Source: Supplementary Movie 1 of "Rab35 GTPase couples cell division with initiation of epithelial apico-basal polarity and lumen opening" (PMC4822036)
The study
The authors grow MDCK (dog kidney epithelial) cells in Matrigel, where a single non-polarised cell divides repeatedly to form a hollow cyst, and test what Rab35 does in setting up apico-basal polarity and the lumen.

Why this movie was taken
It is the control recording, without depletion of Rab35, for comparison with movies of perturbed cells. The cells stably express wild-type mCherry-Rab35 and were transiently transfected with GFP-PODXL (podocalyxin, a transmembrane protein used as an apical marker). Left panel: merge, mCherry-Rab35 red, GFP-PODXL green, overlap yellow. Right panel: GFP-PODXL alone in grey. Live wide-field fluorescence, 100x objective, deconvolved. One image every 5 min; the printed clock (hour:min) runs from 00:00 to 02:50. In the matching figure, time zero is mitotic entry. Scale bar 5 µm as printed (the caption's "5 mm" is evidently a typing error).

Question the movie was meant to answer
Where are PODXL and Rab35 in a cyst-founding cell during and after its first division, and does their distribution change over time?

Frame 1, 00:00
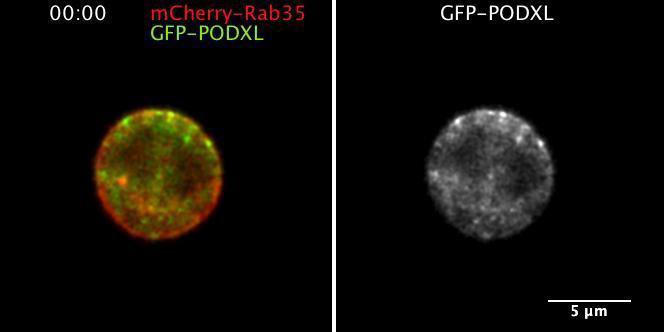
A single MDCK cell embedded in Matrigel is about to found a cyst, and it has no neighbour yet against which to place an apical surface. Podocalyxin (PODXL) is a heavily glycosylated, negatively charged transmembrane protein that ends up on the lumen-facing membrane. In other work on MDCK cysts, PODXL first sits on the matrix-facing surface, then is internalised and carried in vesicles to the contact between the first two daughters, where the lumen opens. Rab35 is a small GTPase that cycles between cytosol and membranes, and is known to act in endocytic recycling and cytokinesis. The recording asks whether Rab35 marks the place where PODXL will be delivered, and when.

At this point the cell is round, as expected at mitotic entry, and shows no furrow. PODXL is spread over the periphery and through the cytoplasm, with its brightest spots along one arc of the cortex and just beneath it; the inner spots are probably vesicles. Rab35 lines most of the plasma membrane, more evidently on the opposite side, with one bright internal spot. Two dim interior zones exclude most PODXL, perhaps chromosomes or spindle, but DNA is unlabelled. Neither protein is focused at a future division site.

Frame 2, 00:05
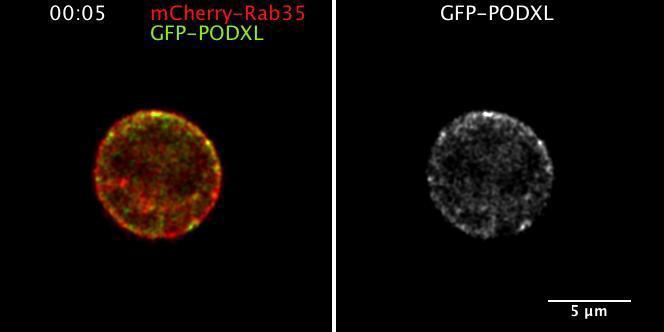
The cell stays round and undivided, in mitosis by the study's timing although its stage cannot be read without a DNA label, and its PODXL now lies mainly at the surface. The cytoplasmic PODXL has fallen to about half the cortical level, while small patches stud the cortex, including a new one on the side that was poor in PODXL before, so the protein is less confined to one arc, though that arc still holds the brightest patch. Vesicles may have fused with the plasma membrane or moved against it, but a slight focus shift or uneven deconvolution could also remove interior haze, and one 5-min step cannot separate these.

Rab35 still lines the plasma membrane and overlaps PODXL in several cortical patches. This puts both proteins at the same surface, but does not show that they bind. The internal Rab35 spot persists with little PODXL, so it is probably a separate compartment. The two PODXL-poor zones are less distinct, which weakens their reading as chromosomes or spindle. Neither protein marks a division site yet.

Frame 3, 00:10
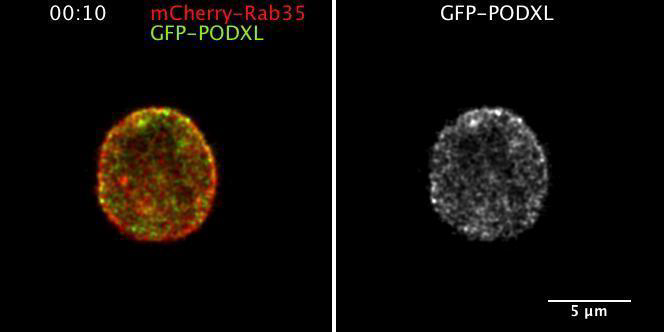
The cell is starting to lose its mitotic roundness: it has become slightly longer than wide, with flatter flanks, but has no furrow. This could be the start of anaphase elongation, in which the separating spindle poles and a relaxing polar cortex stretch the cell, but with DNA and spindle unlabelled, a small rotation or focus shift could give a similar outline.

PODXL is again plentiful inside, as fine puncta through the cytoplasm and a bright cluster just beneath the cortex at one end of the longer axis. Some may be endocytic vesicles taking PODXL off the surface, though a change of focal plane would also reveal more puncta. The interior dimming at 00:05 was therefore not a lasting move to the surface. A PODXL-poor area now lies near that same end, its identity unclear.

Rab35 still lines the plasma membrane, and its internal spot persists with little PODXL. Neither protein is enriched across the cell's middle, where a furrow would be expected if this is the division axis.

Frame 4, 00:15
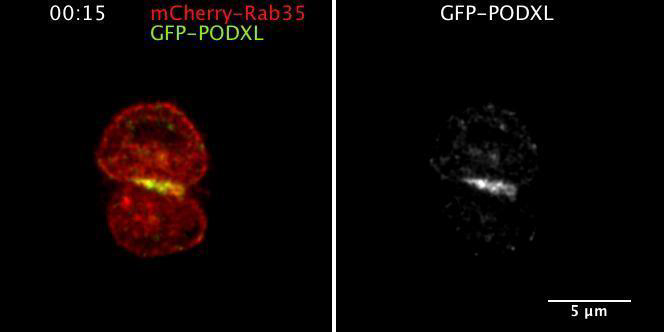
The cell has divided its body in two, and PODXL has gathered at the new interface within the same 5-min step, so a candidate apical site appears during cytokinesis. A deep furrow separates two rounded daughters along the long axis seen at 00:10, supporting anaphase elongation then. Furrowing only 15 min after nominal mitotic entry suggests that the recording began well into mitosis. Abscission cannot be judged.

PODXL forms a dense band about 3 µm long across the cleavage plane, leaving sparse puncta elsewhere. Two apposed membranes alone would give about twice the signal of one, whereas the band is several times brighter than the outer membranes, so PODXL was probably concentrated there, either by vesicle delivery or by cortical flow sweeping surface PODXL into the furrow. Each image is scaled to its own brightest spot, which makes the rest of the surface look emptier than it is.

Rab35 overlaps PODXL along this band while still lining the outer membranes, placing it where it could capture PODXL vesicles, but 5-min sampling hides which arrived first. Its PODXL-poor internal spot has passed to one daughter. The other daughter's polar zone, poor in both proteins, may hold segregated chromosomes. No open lumen is visible.

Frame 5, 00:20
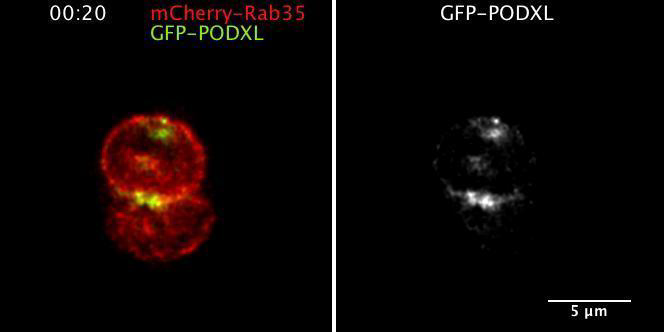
The two daughters still hold most of their brightest PODXL at their shared interface, so the accumulation outlasts the furrowing step. The dense band has become a clumped patch of about 2 µm, with fainter PODXL extending along the contact to either side. PODXL may be clustering or spreading within the membrane, or the interface may have tilted, since the daughters now overlap more and their furrow looks shallower. Closer adhesion could also explain that shape.

One daughter, called the first from here on, now has a PODXL cluster at its pole far from the interface, with a bright spot at the cortex beside it. The cluster has little Rab35, unlike the interface, where both proteins overlap. It is probably a vesicle pool, perhaps recycling endosomes near the centrosome, which lies poleward of the chromosomes in telophase; the PODXL-poor zone just inside it fits that reading. Newly endocytosed surface PODXL or a focus change is also possible.

On the interface side of that zone, the same daughter has a diffuse area rich in Rab35 with weak PODXL, perhaps a second endosomal group. PODXL is therefore already divided between the interface and the cytoplasm, and no lumen is visible.

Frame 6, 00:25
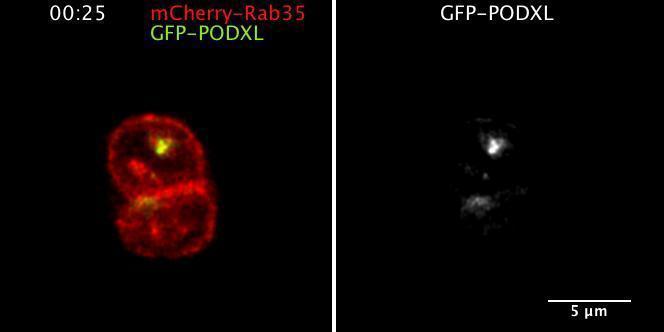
The daughters are pressing more firmly together while PODXL is shared unevenly between their contact and an internal pool. They meet along a straighter boundary with a shallower furrow, which supports the closer adhesion suggested at 00:20.

In the first daughter, the polar PODXL cluster has become more compact, lies roughly 0.9 µm further inward, and now outshines the interface. It overlaps some Rab35. Vesicles are probably converging on a recycling compartment, perhaps the first leg of transport toward the contact. The cortical spot beside it is gone, possibly internalised. The Rab35-rich area nearer the interface has condensed into a bright body with almost no PODXL, so this daughter now has two distinct internal compartments.

PODXL at the interface has dimmed to a diffuse patch near one end, while Rab35 lines the whole contact, most strongly where PODXL is scarce. Two apposed membranes could explain much of that Rab35 signal, but the mismatch shows that Rab35 alone does not predict local PODXL abundance. PODXL may have been re-endocytosed, or the patch may have left focus; its blur favours caution. No lumen is visible.

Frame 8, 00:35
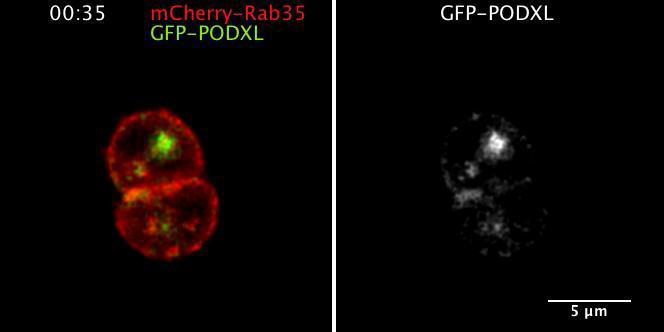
The daughters now hold PODXL in internal pools on both sides of their contact, while a patch persists at the interface. In the first daughter, the large pool broadens to about 1.5 µm without a clear approach to the contact, and overlaps less with Rab35. More vesicles are probably collecting around a recycling compartment.

The Rab35-rich body that had condensed in that daughter by 00:25 gains PODXL by 00:30 and then looks like several puncta. It is probably an endosome that PODXL can enter, though stacked vesicles could overlap too. It is distinct from the internal Rab35 spot of the mitotic cell, which passed to the sister at division and is no longer separable there. The sister gains weaker central puncta, only partly matching Rab35.

At one end of the contact, PODXL remains as a diffuse patch of about 1.7 µm overlapping Rab35. It now lies on the contact line instead of just inside the sister, so PODXL was not lost from the interface at 00:25. Faint PODXL specks on the outer membranes suggest incomplete clearance, although display rescaling could expose them. No lumen is visible.

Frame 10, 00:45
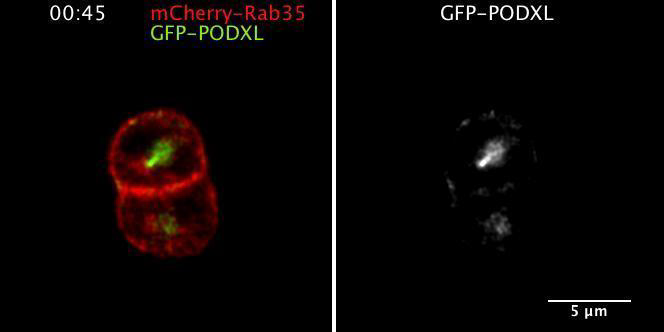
The first daughter is consolidating its PODXL into one perinuclear-type compartment, while the contact loses most of its PODXL but keeps its Rab35. At 00:40 a bright PODXL focus appears where that daughter's smaller puncta had been, joined to the large pool by a faint bridge. By 00:45 the two form one wedge with a bright tip: the pool has shifted about 0.5 µm toward the contact, and the focus has moved back toward the pool. Vesicles are therefore probably merging or clustering along microtubules near the centrosome, rather than streaming directly to the interface. The sister gathers its dimmer puncta into a single cluster.

The short PODXL band at the contact fades through 00:40 to a few specks, perhaps by re-endocytosis, though focus loss or display scaling could contribute. Rab35 now lines a smoother, continuous contact but overlaps little with the internal pools, so its presence there does not suffice to hold PODXL. No lumen is visible.

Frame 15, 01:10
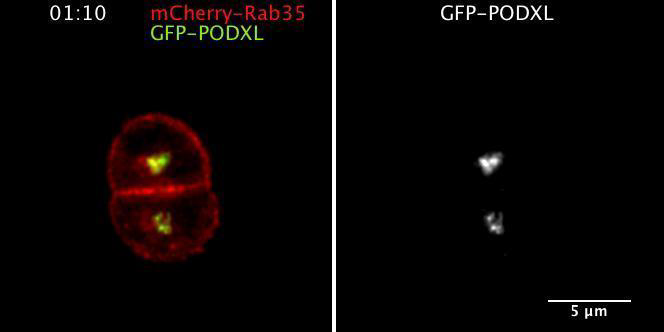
The daughters have largely cleared PODXL from their surfaces into one compact endosomal pool each, so its loss from the contact at 00:45 was not a brief lapse. Specks of PODXL still dotted the outer membranes and contact at 00:50, faded sharply by 00:55 and are undetectable by 01:05. Endocytosis is the likely cause, though bleaching or display scaling could hide weak surface signal. In other work, MDCK doublets pass through such a vesicle stage after apical proteins leave the matrix-facing membrane (PMC11609601).

In the first daughter, the wedge condenses to a lobed cluster about 1.5 µm across. The sister's diffuse pool tightens and brightens by 00:55. Each pool ends only about 0.3 µm closer to the contact and stops just under 2 µm short of it, probably in pericentrosomal recycling endosomes.

Rab35 keeps lining the contact, now almost straight as adhesion matures. A Rab35-rich cluster beside the first daughter's pool moves against it from 01:00 and overlaps it partly by 01:10, as Rab35 inside the pool rises from about a quarter to half of its contact level. This gradual approach may reflect Rab35 joining PODXL endosomes before export, although merging neighbours would look alike. No lumen is visible.

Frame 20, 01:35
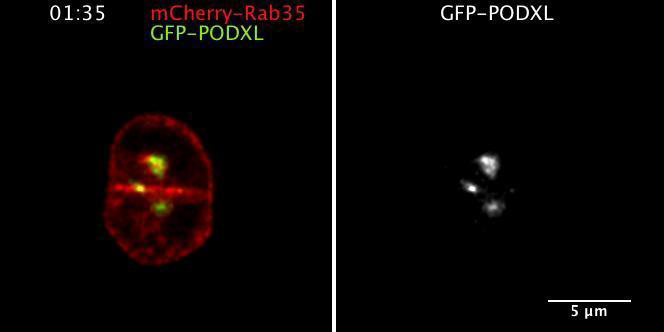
The daughters have begun returning PODXL to their contact, so the cleared, pooled state at 01:10 was followed by re-export. Faint PODXL appears beside the contact by 01:20, mostly just inside the sister and strung out between her pool and the contact. It becomes a small spot on the contact by 01:30, and at 01:35 is a bright focus under 1 µm long that overlaps Rab35. Outer membranes stay almost free of PODXL, which suggests directed delivery, probably of recycling vesicles that dock there and start an apical membrane initiation site. The first arrivals probably come from the sister.

Rab35 lined the whole contact before this PODXL arrived, consistent with a docking role. The focus is off-centre, however, so something more local must select the site, perhaps the midbody, which is unlabelled; in other MDCK work the initiation site forms around the midbody (PMC4976216).

The sister's pool moves about 0.9 µm closer to the contact, over half of it by 01:20; the first daughter's barely approaches but tapers toward it. Rab35 still overlaps the first pool only partly, densest along its flank, but this overlap has held since 01:10, which fits Rab35 joining the pool before export. No lumen is visible.

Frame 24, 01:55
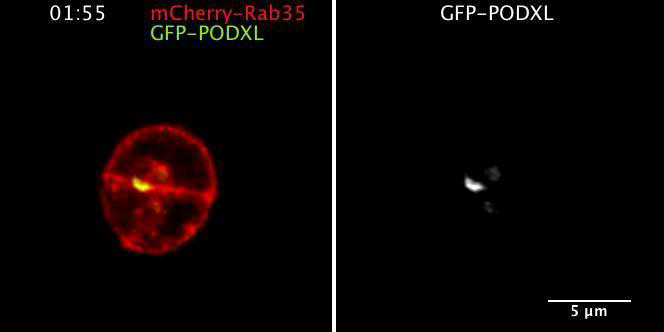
The daughters are moving PODXL out of their endosomal pools and building it up at one site on their contact, so the re-export begun by 01:35 continues and is largely complete. The contact focus lengthens from under 1 µm to roughly 1.3 µm and becomes by far the strongest PODXL signal, while both pools fade. The sister's pool is faint by 01:45, and the first daughter's drains later, reaching a similar level by 01:55. The first pool falls from nearly three times the focus's signal to about a tenth of it, and comparing the two within one image rules out display scaling or uniform bleaching as the cause. Recycling vesicles probably dock and fuse at the existing patch, which stays off-centre instead of spreading along the contact.

Rab35 overlaps this patch but still lines the whole contact, so it may tether vesicles without alone choosing the site. It fills more of the first pool as that pool empties, and is still there at 01:55 when little PODXL is left. Rab35 is therefore associated with the compartment itself, which fits the idea of an export endosome.

That pool moves about 0.7 µm closer to the contact; the sister's does not. The pair rounds up into a compact doublet, probably through stronger adhesion. No open lumen is resolved within the patch.

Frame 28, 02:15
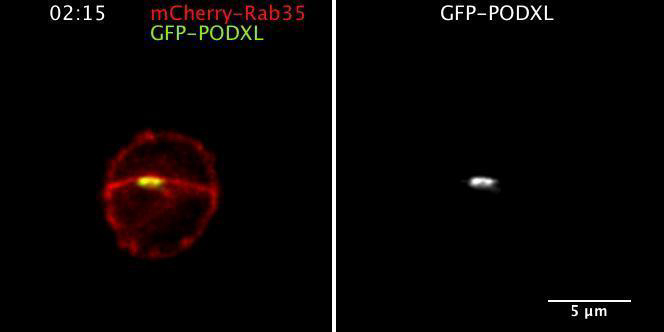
The daughters finish moving detectable PODXL from their endosomal pools to one apical patch on their contact. The first daughter's pool, nearer the contact, is gone by 02:00. The sister's dims at 02:05 as it comes closer, and by 02:10 no separate pool remains, only a faint PODXL tail on the sister's side of the patch. Meanwhile the patch changes from a bent 1.3 µm focus to a straighter bar of about 1.6 µm. Late-arriving vesicles probably fuse at or beside the existing patch, enlarging it along the contact. Lateral spreading or tilt of the interface could also contribute, and display scaling may hide small remaining pools.

Rab35 travels with the sister's last pool, from about 1.5 µm to 0.5 µm from the contact, and remains as a small PODXL-poor spot beside the patch at 02:10 and 02:15. Its cargo has probably been handed over while the Rab35 membrane stays behind, although 5-min steps cannot prove that it is the same body. Rab35 still overlaps the patch and lines the contact beyond it, where PODXL remains scarce, so apical identity stays local. The patch remains slightly off-centre. Its two bright lobes lie along the contact, not across it, so they do not show two membranes separating, and no open lumen is resolved.

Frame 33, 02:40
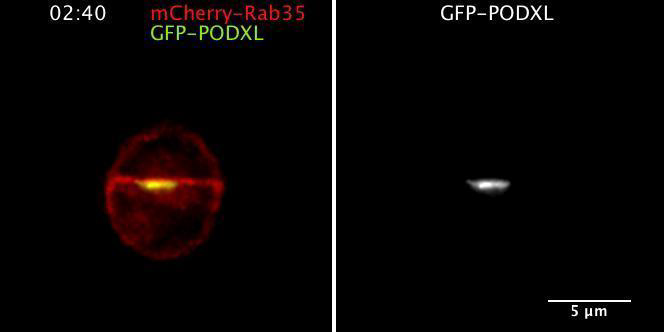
The daughters are enlarging their shared apical patch although no separate PODXL pool remains visible to feed it. The PODXL bar lengthens from about 1.6 to 2.5 µm, fastest until 02:25 and more slowly afterward, and reaches about a third of the contact. It extends mainly toward the middle of the contact, so the site becomes slightly less off-centre. This growing end is where the sister's last pool arrived, and a faint PODXL tail and a small Rab35 spot still lie beside it at 02:20. Late vesicle fusion could therefore start the growth and lateral spreading within the membrane continue it, though a tilting interface could also contribute.

The Rab35 spot seems to draw back to about 1.3 µm from the contact by 02:30 and is not found from 02:35, perhaps returning to the cytoplasm, dispersing or leaving focus. Rab35 persists along the whole contact, which straightens, while its signal on the outer membranes becomes fainter and less clumped. This may reflect Rab35 redistribution, but fading that differs between daughters from one image to the next suggests that focus contributes.

The patch bows by about 0.2 µm toward one daughter, with PODXL lying slightly to that side of the Rab35 line. The apical membrane may be starting to bulge, but tilt or a shift between channels could look alike. PODXL's negative charge is thought to help apposed membranes separate, yet no gap is resolved, so an open lumen is not shown.

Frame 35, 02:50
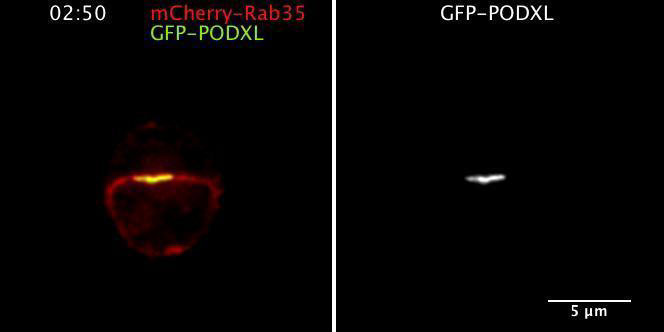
The daughters now keep a stable, shared apical patch: PODXL stops spreading and stays at about 2.4-2.6 µm, with none visible on outer membranes or in endosomal pools. Its supply has probably run out, or a boundary, perhaps junctions, now confines it, though neither is labelled. The patch thins into a slightly kinked line that coincides with Rab35, so the bulge I suggested at 02:40 was more likely interface tilt or blur than an opening lumen.

Rab35 persists along the contact while one daughter's outer membrane almost loses it and the sister's remains visible. Such one-sided loss points to focus more than redistribution. The contact now arches slightly into the fading daughter, perhaps from unequal cortical tension, or again tilt.

Over the recording, PODXL thus moved from surface to endosomes to one contact site, where Rab35 was already present. This order fits Rab35 as a docking factor, but does not test it. No open lumen is resolved by the end.

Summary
An MDCK cell founding a cyst must build an apical surface where none exists, and does so where its two daughters meet. At mitotic entry (00:00), PODXL lay at the surface and in cytoplasmic puncta, while Rab35 lined most of the plasma membrane. By 00:15 the cell had furrowed, and PODXL formed a dense band across the cleavage plane, overlapping Rab35. This first accumulation did not last. From 00:20 to 00:45 PODXL faded from the contact and gathered inside both daughters, probably in pericentrosomal recycling endosomes, and by 01:05 none was detectable at the surface. Rab35 stayed along the contact, and from 01:00 also increasingly overlapped the first daughter's pool. Between 01:20 and 01:35 PODXL returned to one off-centre spot on the contact. The internal pools then emptied by about 02:10 as this patch grew, probably through vesicle docking and fusion. It lengthened to about 2.5 µm, a third of the contact, by 02:40 and stabilised by 02:50. No open lumen was resolved.

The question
The movie answers clearly where the two proteins are at this resolution, and that their distribution changes. PODXL goes from surface and cytoplasm (00:00) to the cleavage plane (00:15), internal pools (00:45), a contact patch with residual pools (01:55) and finally the contact alone (02:50). Rab35 begins around the membrane, lines the contact throughout, and partly overlaps the internal PODXL pools, outlasting PODXL in them. Its late loss from one outer membrane may be a focus effect.

Their order is only partly answered: Rab35 precedes PODXL's second arrival, but 5-min sampling hides which reached the furrow first. One control doublet cannot show that Rab35 captures PODXL, and overlap does not show binding. The companion recordings help: with Rab35 depleted, or with a PODXL tail mutant, PODXL still forms internal pools but ends on the outer membranes with no lasting contact patch. Rab35 and the PODXL tail thus seem to matter more for where PODXL is returned and kept than for its uptake, with one cell seen for each condition. Other work describes direct anchoring of PODXL by Rab35 at the initiation site (PMC7360740).

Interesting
First, PODXL reaches the division plane twice, about 75 minutes apart. The early band may be a provisional apical site that is dismantled, or surface protein swept in by the furrow. The tail mutant shows only faint PODXL at its new interface, whereas Rab35-depleted daughters do show some, so the cause stays open. In fixed cultures most doublets have PODXL on the outer membranes first (PMC11609601), a stage this pair largely skips. I am fairly sure of the sequence, unsure of the cause. Surface-labelling PODXL before division, with faster volumetric imaging and blocked endocytosis, would help.

Second, PODXL returns to a small off-centre patch although Rab35 lines the whole contact, so another cue probably restricts the site. The midbody is a candidate, with moderate confidence. Imaging a midbody marker and displacing or ablating the midbody would test this; GTP-bound Rab35 might also be local, which an effector-based probe could show.

Third, the patch keeps lengthening after separate pools become undetectable (02:10 to 02:40), at the end where the sister's last pool arrived and where a PODXL-poor Rab35 spot lingers until 02:30. Late vesicles may start this growth and membrane spreading continue it, but interface tilt could also contribute, so confidence is low. Photobleaching part of the patch, with volumetric imaging and a junction marker, could separate these.

